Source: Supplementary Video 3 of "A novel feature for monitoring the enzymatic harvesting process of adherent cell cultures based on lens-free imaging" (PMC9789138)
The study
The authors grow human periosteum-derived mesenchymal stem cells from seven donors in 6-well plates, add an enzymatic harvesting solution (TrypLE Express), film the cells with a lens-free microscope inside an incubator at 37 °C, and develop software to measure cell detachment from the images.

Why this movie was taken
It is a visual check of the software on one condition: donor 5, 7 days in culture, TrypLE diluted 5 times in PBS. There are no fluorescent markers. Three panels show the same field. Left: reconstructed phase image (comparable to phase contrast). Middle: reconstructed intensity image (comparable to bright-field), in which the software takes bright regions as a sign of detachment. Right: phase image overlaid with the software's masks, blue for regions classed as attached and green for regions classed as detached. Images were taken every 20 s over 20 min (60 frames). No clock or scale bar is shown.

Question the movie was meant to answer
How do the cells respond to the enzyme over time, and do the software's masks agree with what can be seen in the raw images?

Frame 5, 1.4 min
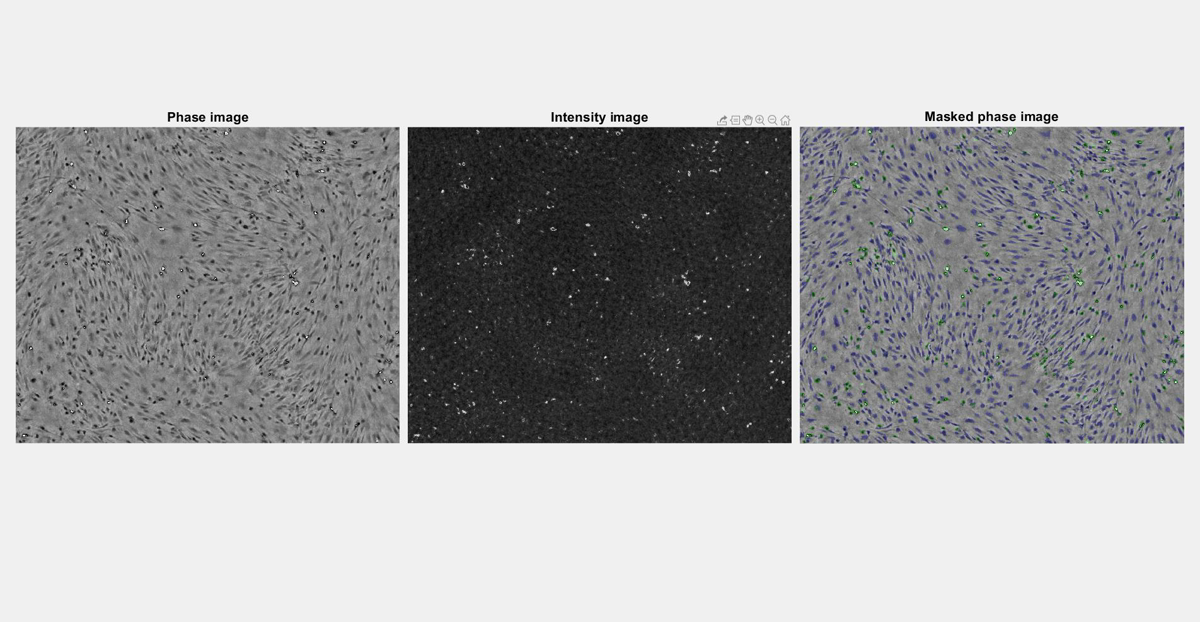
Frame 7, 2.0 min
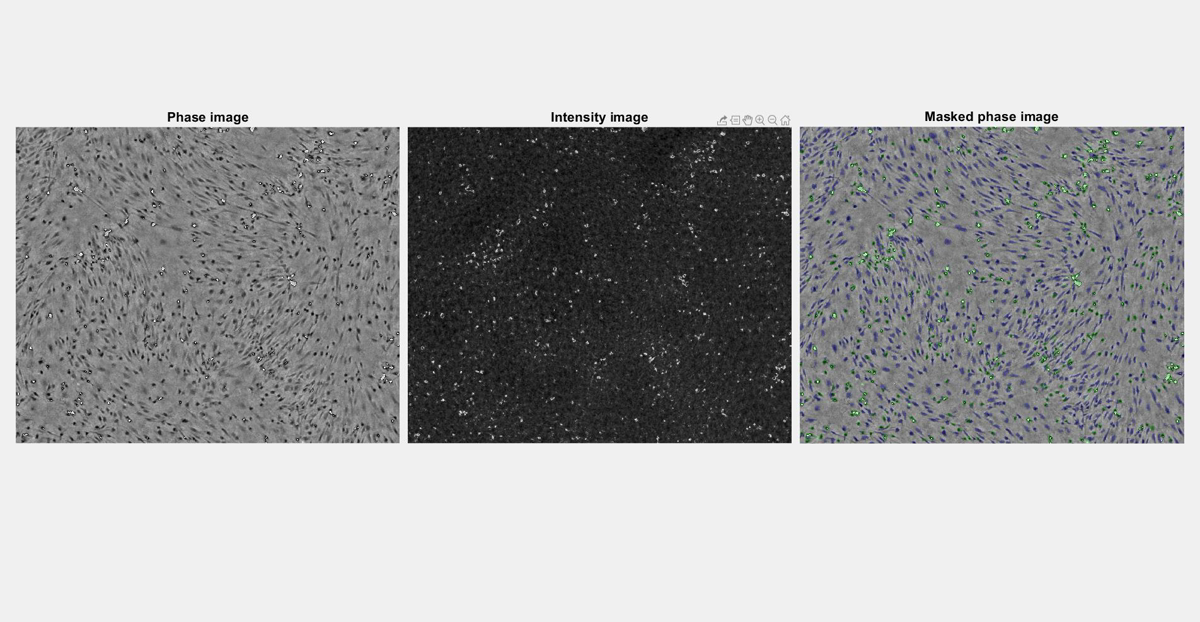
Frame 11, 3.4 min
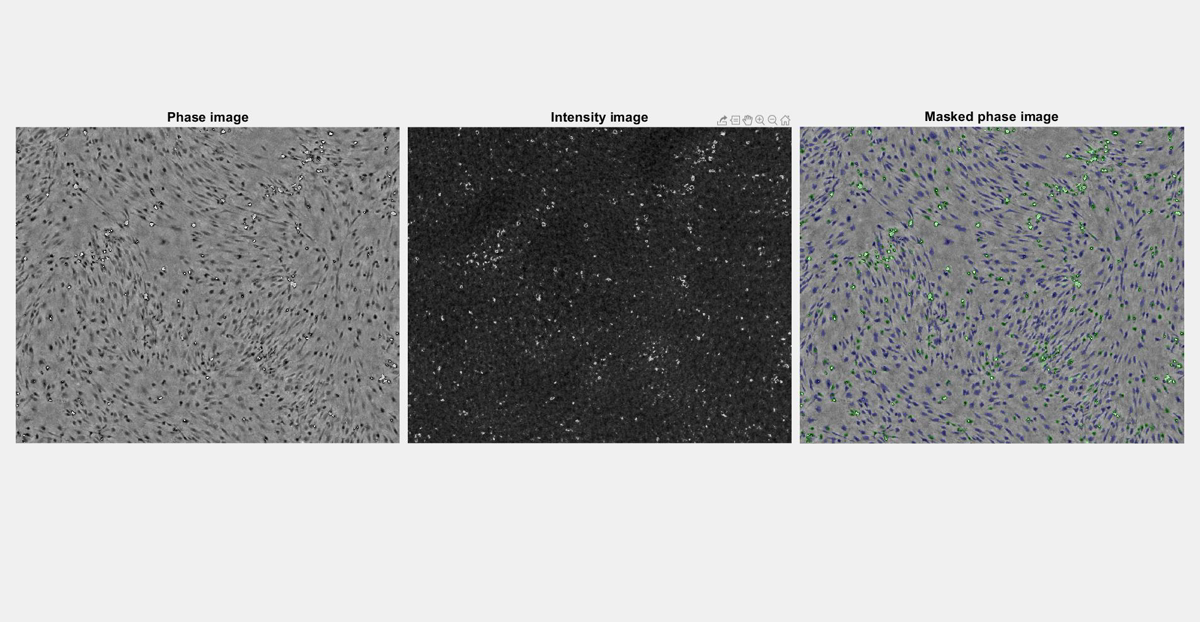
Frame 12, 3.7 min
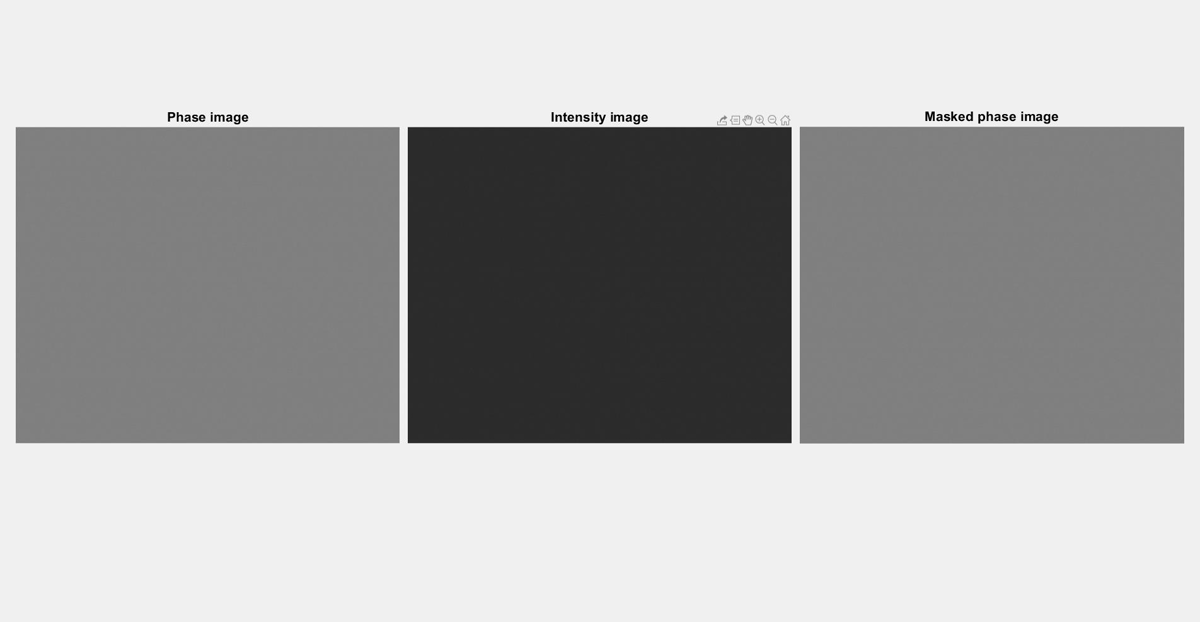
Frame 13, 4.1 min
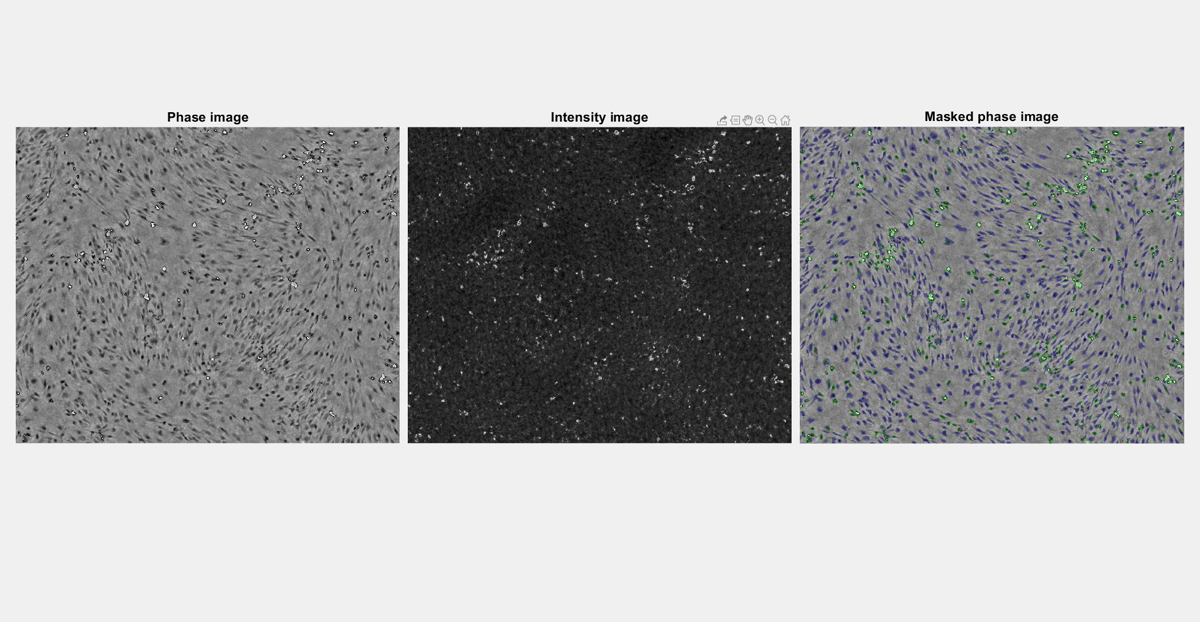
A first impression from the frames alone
Release is two-phase: a fast wave overshoots, slips back, and only later gives way to slow cell-by-cell rounding. Seen: the detached share jumps to about 22% by 2.0-2.4 min, slips to about 18% by 5.4 min, then climbs at about 3 percentage points per minute from about 6 min. Simple accumulation of protease cuts predicts a monotonic rise, so the dip needs a second process. Established: trypsin-like proteases can activate protease-activated receptors (PARs), which drive Rho-dependent actomyosin contraction that often subsides as the receptors desensitise. Inference: the first wave may be an active, signalled contraction and the slow phase the true loss of anchors. If so, early rounding is not harvest. Alternatives are mechanical or thermal shock from adding liquid, loss of calcium, two anchorage classes, or a focus change.

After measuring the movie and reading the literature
Some cells seem to let go, then re-settle
About two minutes after filming starts, roughly 28% of the cell area is scored as detached by the harvesting enzyme; this slips to about 23% before climbing slowly to 60%, a dip the authors already plotted and described as an unexpected 'stationary or re-attachment phase', and whose cause remains untested.

What cannot be decided comes first: no PBS-only, inactive-enzyme, inhibitor or refocused film exists, so the cause of this dip is untested, and the paper has no replicates.

The dip itself is real in the pixels. In this donor 5 well the detached share climbs from 3.0% (frame 4) to 27.8% (frame 8), slips to 22.8% (frames 17-18), then rises to 59.9%. It is also there without the software's masks: bright pixels fall from 1.55 to 1.39%, and cells carrying a bright spot from 37 to 31% of 862.

Single objects explain where it comes from. Of 248 objects called detached at frame 8, 96 are called attached at frame 18. A fairer comparison uses only newly labelled objects: 98/235 early against 53/353 later; the difference survives at equal brightness (44/92 against 18/170 in the middle class). Traffic runs both ways, however, and 31/106 of the brightest early objects also revert. Reverters in the montage remain compact dark cells in place and do not visibly spread again, so "re-attached" claims more than is seen.

The label is lost at a similar clock time whether a cell rounded at frame 5 or 8 (median first loss at frames 13 and 9). This does not fit a timer started by each cell's rounding, and leaves room for a field-wide event in the liquid, temperature or optics. Wells were aspirated dry and refilled, and each series was reconstructed at one hand-chosen depth. A small global dip in fine contrast exists; against a pure focus shift, 99 stayers do not fade and some cells darken.

Two of four independent movies show the dip, one a plateau and donor 6 none. In donors 1 and 3 raw brightness barely falls, and in donor 1 early reversal is hardly above later reversal (62/498 against 15/143), though higher at equal brightness. The object-level claim is therefore limited to this well.

The result is not new. Figure 7a plots this condition, and the text names an unexpected "stationary or re-attachment phase". Contractility-dependent rounding during de-adhesion is known in other cells. The closest PAR2 experiment opened assigns the transient contraction to PLC and myosin light-chain kinase, not Rho kinase, which weakens the reader's version. What remains as an addition is a measured early reversibility, without a mechanism.

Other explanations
1) Optical/reconstruction change (fixed hand-chosen depth; warming or settling liquid): about 30%. For: clock-aligned loss; small dip in fine phase contrast outside ever-detached regions (11.7 -> 11.2 -> 12.2 at f7, f18, f31); slight median paling; 31/106 brightest objects also lose the label; reversion varies regionally, 0.17-0.47 in a 3x3 grid; Fig. S1 shows depth alters bright regions. Against: 99 stayers unchanged; some cells darken while others pale; no dip in donor 6; sideways drift <0.6 px to f23. The temperature record (Fig. S3) starts after equilibration and does not measure warming after liquid is added. 2) Mostly threshold flicker plus growth of the attached mask: about 20%. Blue area 19177 -> 21245 px f8-18; flicker 11-15% per frame step. Too small alone here, because green area and raw bright pixels fall, but probably important in donors 1 and 3 where raw brightness is flat. 3) Liquid, thermal, osmotic or mechanical response: wells were aspirated dry and then received 1 ml; a leading trigger within the real-change half, needing no protease signalling. 4) Two anchorage classes (authors): explains two rates, not a decrease. 5) Calcium loss: not testable.

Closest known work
Nearest: PMC9789138 (source, opened): same data, same dip, named re-attachment phase. Left as new: only the age- and brightness-matched object fate (98/235 vs 53/353) and its clock-aligned timing. PMC10165398 (opened, passages): partial loss of adhesion triggers ROCK-dependent rounding in HeLa under Accutase or EDTA; active rounding is shared, but no transient reversal in passages read. PMC4157833 (opened, passages): trypsin de-adhesion of fibroblasts, two time constants, contractility dependent; no dip in passages read. PMC3688948 (opened, passages): PAR2 peptide gives transient then sustained contraction in smooth muscle; the transient part is PLC/MLCK-dependent, the sustained part Rho-kinase-dependent, which does not match the reader's transient-Rho idea. PMC11365101 (opened, abstract-level passages): trypsin alters cytoplasm and volume from the first seconds in MDCK; supports a volume rival.

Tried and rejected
Blank frames as cause: rejected. Sideways drift: too small. Denominator only: rejected for this movie, not for donors 1 and 3. Age of the label as sole cause of early reversibility: rejected in the main movie, reduced the contrast from 39% vs 2-6% to 42% vs 15%, and nearly removed it in donor 1. Claim that only dim, marginal objects revert: narrowed, since 31/106 of the brightest do too. Timer tied to each cell's own rounding: not supported. Uniform focus loss: disfavoured, not excluded. Re-spreading: not demonstrated, masks too coarse (about 20-50 px per object). Seven literature searches found no other report of this phase; only open PMC titles and abstracts were searched.

